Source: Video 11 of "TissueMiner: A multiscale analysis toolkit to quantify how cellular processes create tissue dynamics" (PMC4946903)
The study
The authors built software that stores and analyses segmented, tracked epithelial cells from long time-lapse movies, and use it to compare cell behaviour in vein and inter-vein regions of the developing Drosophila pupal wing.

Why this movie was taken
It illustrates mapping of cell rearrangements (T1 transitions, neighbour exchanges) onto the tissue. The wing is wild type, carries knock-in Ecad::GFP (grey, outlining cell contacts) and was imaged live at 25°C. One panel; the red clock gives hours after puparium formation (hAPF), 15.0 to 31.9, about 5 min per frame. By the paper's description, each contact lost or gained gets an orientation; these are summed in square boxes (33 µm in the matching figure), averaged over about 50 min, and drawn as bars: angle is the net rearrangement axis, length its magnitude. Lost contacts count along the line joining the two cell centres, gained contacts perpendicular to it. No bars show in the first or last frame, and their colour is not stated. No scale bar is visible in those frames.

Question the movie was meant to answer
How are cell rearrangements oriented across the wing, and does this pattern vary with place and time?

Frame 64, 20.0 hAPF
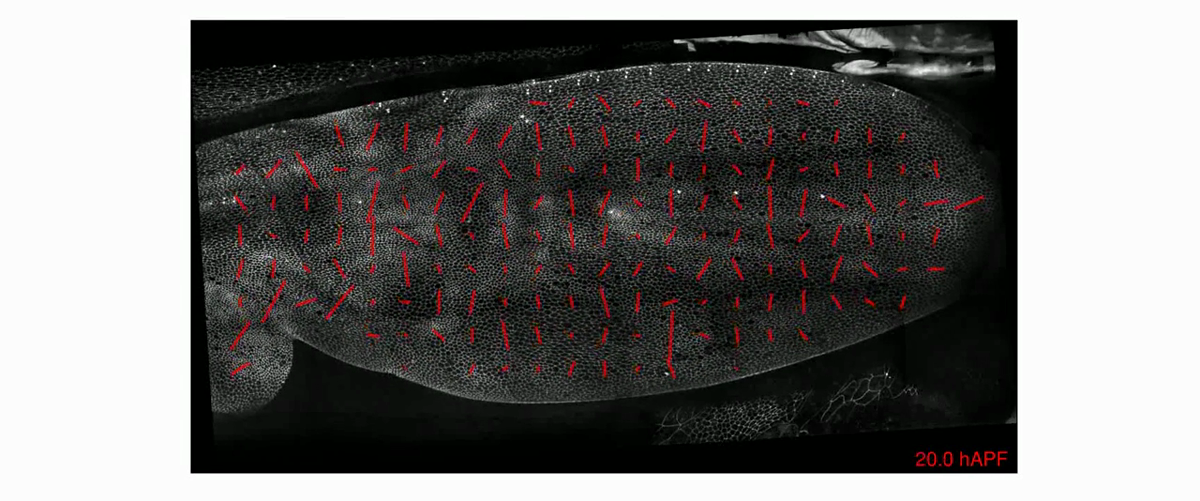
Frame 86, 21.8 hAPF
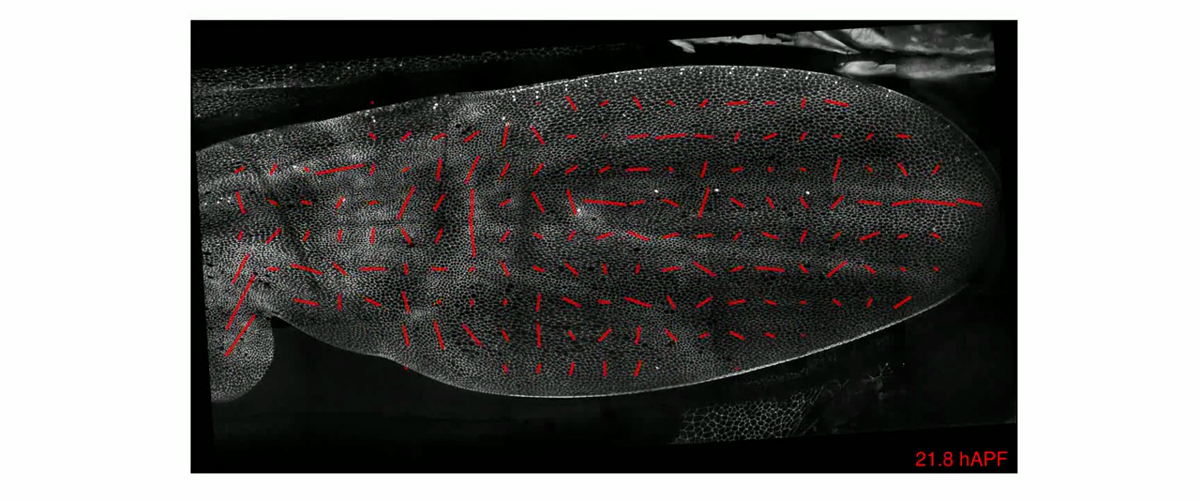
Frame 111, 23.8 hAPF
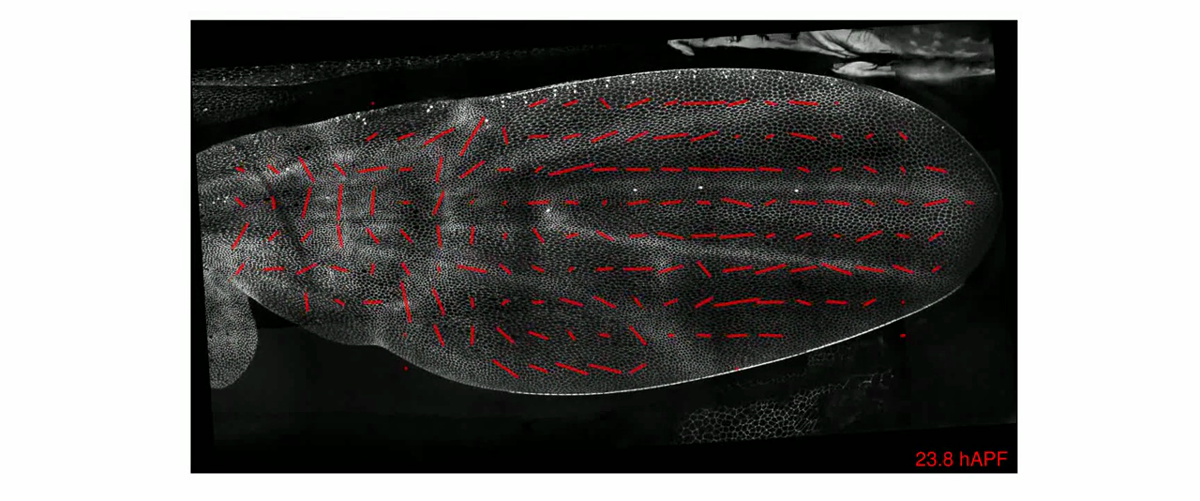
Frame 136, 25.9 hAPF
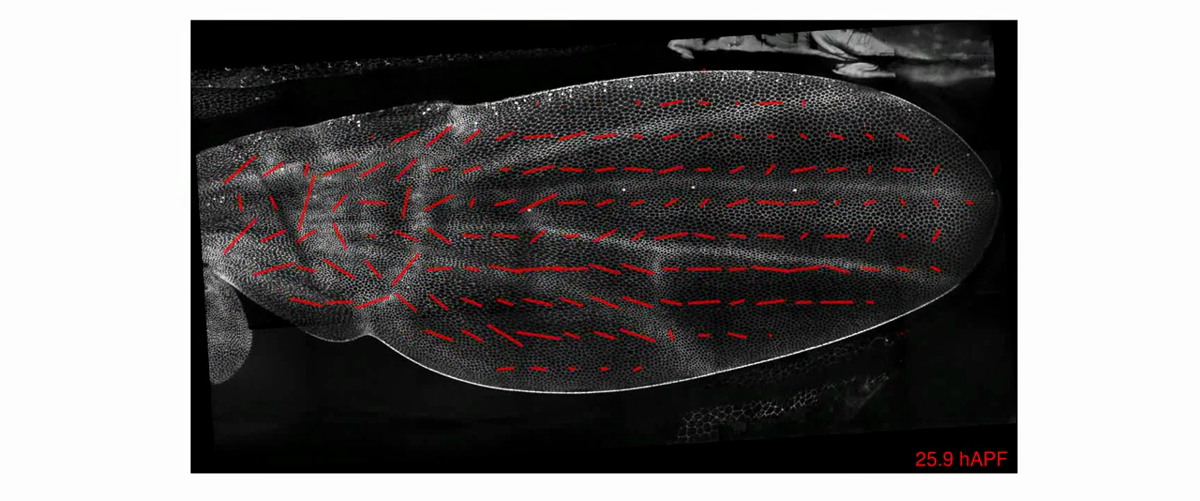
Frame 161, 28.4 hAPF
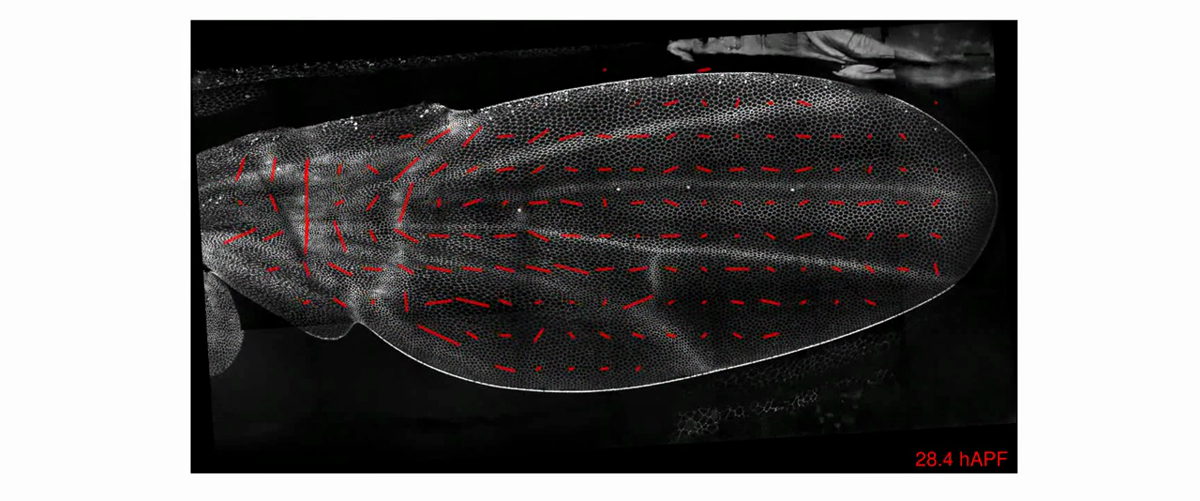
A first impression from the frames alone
The T1 axis reverses distally first and the reversal spreads toward the hinge. Seen: proximal-distal bars appear near the tip and distal L3 around 20-21 hAPF, fill the distal half by about 23.8 and reach the proximal-posterior blade by about 25.9. The distal bars also shorten first. Established: hinge contraction pulls the blade from its proximal end against a distal cuticle tether. Inference: if local stretch alone triggered reversal, proximal cells, which the earlier notes describe as more stretched, should switch first. Distal junctions may yield at lower stretch, active anterior-posterior exchange may end there sooner, or a developmental timer may run from distal to proximal.

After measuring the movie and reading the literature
Wing cell rearrangements reverse last near the hinge
In this one fly wing, cell neighbour exchanges turned from across the wing to along it at about 21 hours over most of the blade and about two hours later in a strip beside the contracting hinge, with no steady wave running from tip to hinge across the middle of the blade.

Cause could not be tested: no second wing, mutant or laser cut was available, and all three other movies opened show this same animal. What follows is timing in one wing.

As the pupal wing is pulled long by its contracting hinge, its cells first swap neighbours so as to widen the blade (AP), later so as to lengthen it (PD). The first reader saw this reversal begin at the tip and spread towards the hinge.

I measured every bar and, because tissue slides through fixed boxes, placed the boxes in a tissue-following coordinate from the same wing's stripe movie. Over most of the blade the axis reverses at about 21.0-21.5 hAPF, without distal-first order. A strip beside the hinge waits until 23.3 h (22.6-24.7), in 9 of 9 rows. The border is not sharp: with bins shifted distally only 3 of 6 rows are late, and the neighbouring region is intermediate. The tip goes early, 19.6 h, in 4 rows at an edge. PD bars also fade first at the tip (24.7-25.5 h against about 28 h). Two frames with spurious bars were dropped.

The reader argued that proximal cells, being more stretched, should switch first. Before the switch the late strip is less stretched than its neighbours: 10.1 px at 20.2 h, 6.5 at the hinge border, against about 12. It is still shortening along PD while distal tissue lengthens. Hinge compression delaying PD exchange is therefore a plausible account; longer-lasting autonomous AP exchange is a compatible one. Much speaks against a simple stretch rule: the tip switches at lower stretch, elongation at the switch varies widely, the correlation with elongation is not significant once the most proximal region is removed (rho -0.26, p=0.22), and prior strain has the opposite sign in the distal blade (+0.54).

The source paper reports the reversal at about 22 hAPF and, in Figure 4-supplement 1A, plots proximal L3-L4 still AP or oblique when distal regions are PD. Its predecessor says tissue shear decreases beginning distally and proceeding proximally. The nearest paper, PMC10843330, states that distal regions shear early and proximal ones later, and plots rearrangement shear over time in four subregions of four wings.

The lag near the hinge is seen in this wing; a tip-to-hinge wave is not. The distal-early, proximal-late pattern is already known, so novelty is low.

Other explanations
1. Longer-lasting autonomous AP exchange beside the hinge or L3-L4 attachment (about 30%, compatible with the favourite). For: AP T1 shear persists in dumpy wings; Dachs promotes AP T1s. Untested by region here.
2. Lower junction yield level distally (about 5%). For: tip switches at about 8-9 px. Against: 4 rows at an edge, extrapolated coordinate; u 720-880 shows no such difference from u 640-720.
3. Distal-to-proximal timer or graded wave (about 5%). For: tip early, proximal flank graded over u 560-720. Against: no distal-first order across u 720-960; 880-960 is slightly later than 720-800.
4. Artefact: fixed boxes, 50-min smoothing, or hinge tissue counted as blade (about 10% for the whole lag). For: the hinge border was set by eye and the lag weakens to 3 of 6 rows at u 605-688. Against: it survives tissue-following coordinates in 9 of 9 rows at u 560-640.

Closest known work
PMC10843330 (opened; figures not viewable), nearest: states that distal blade regions shear more early and proximal regions start deforming later, citing Merkel 2017 (not opened), and plots accumulated rearrangement shear over time for the hinge and four blade subregions in 4 wild-type wings. Same: regional PD timing, including rearrangements. Left as new: only an explicit T1 switch time per region, and a step rather than a wave; its curves may already show this.
PMC4574473 (opened; figures not viewable): AP-to-PD T1 switch, T1 patterns at 17.5, 21 and 26 hAPF, whole-wing Video 6, tissue shear decreasing 'beginning distally and proceeding proximally', stress dependence of PD T1s and a delay after stress. Differs: no regional T1 switch time in the passages read.
PMC7617321 (opened): Dachs-driven AP T1s opposed by hinge tension; distal wing only.
PMC11806038 (opened): at 24 hAPF proximal cells are more elongated with higher myosin polarity than distal ones. This partly supports the reader's premise; here too, at 24.0 h u 560-720 (12.0-13.3 px) exceeds u 880-960 (9.8), but that is after the distal switch.

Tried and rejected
A graded distal-first wave across the distal blade: tested with fixed columns, tissue-following bins, row bootstrap and an injected delay; not found at u 720-960. Single elongation threshold: rejected (9.0-16.3 px at the switch for u>=605; tip and most proximal region lower). PD strain as a predictor inside the blade: not supported, opposite sign distally. Frames 95 and 106 removed. Caveats: one wing; elongation bars cap near 19 px; hinge border by eye (u about 540-560); tip coordinate extrapolated; some posterior stripe tracks stuck.

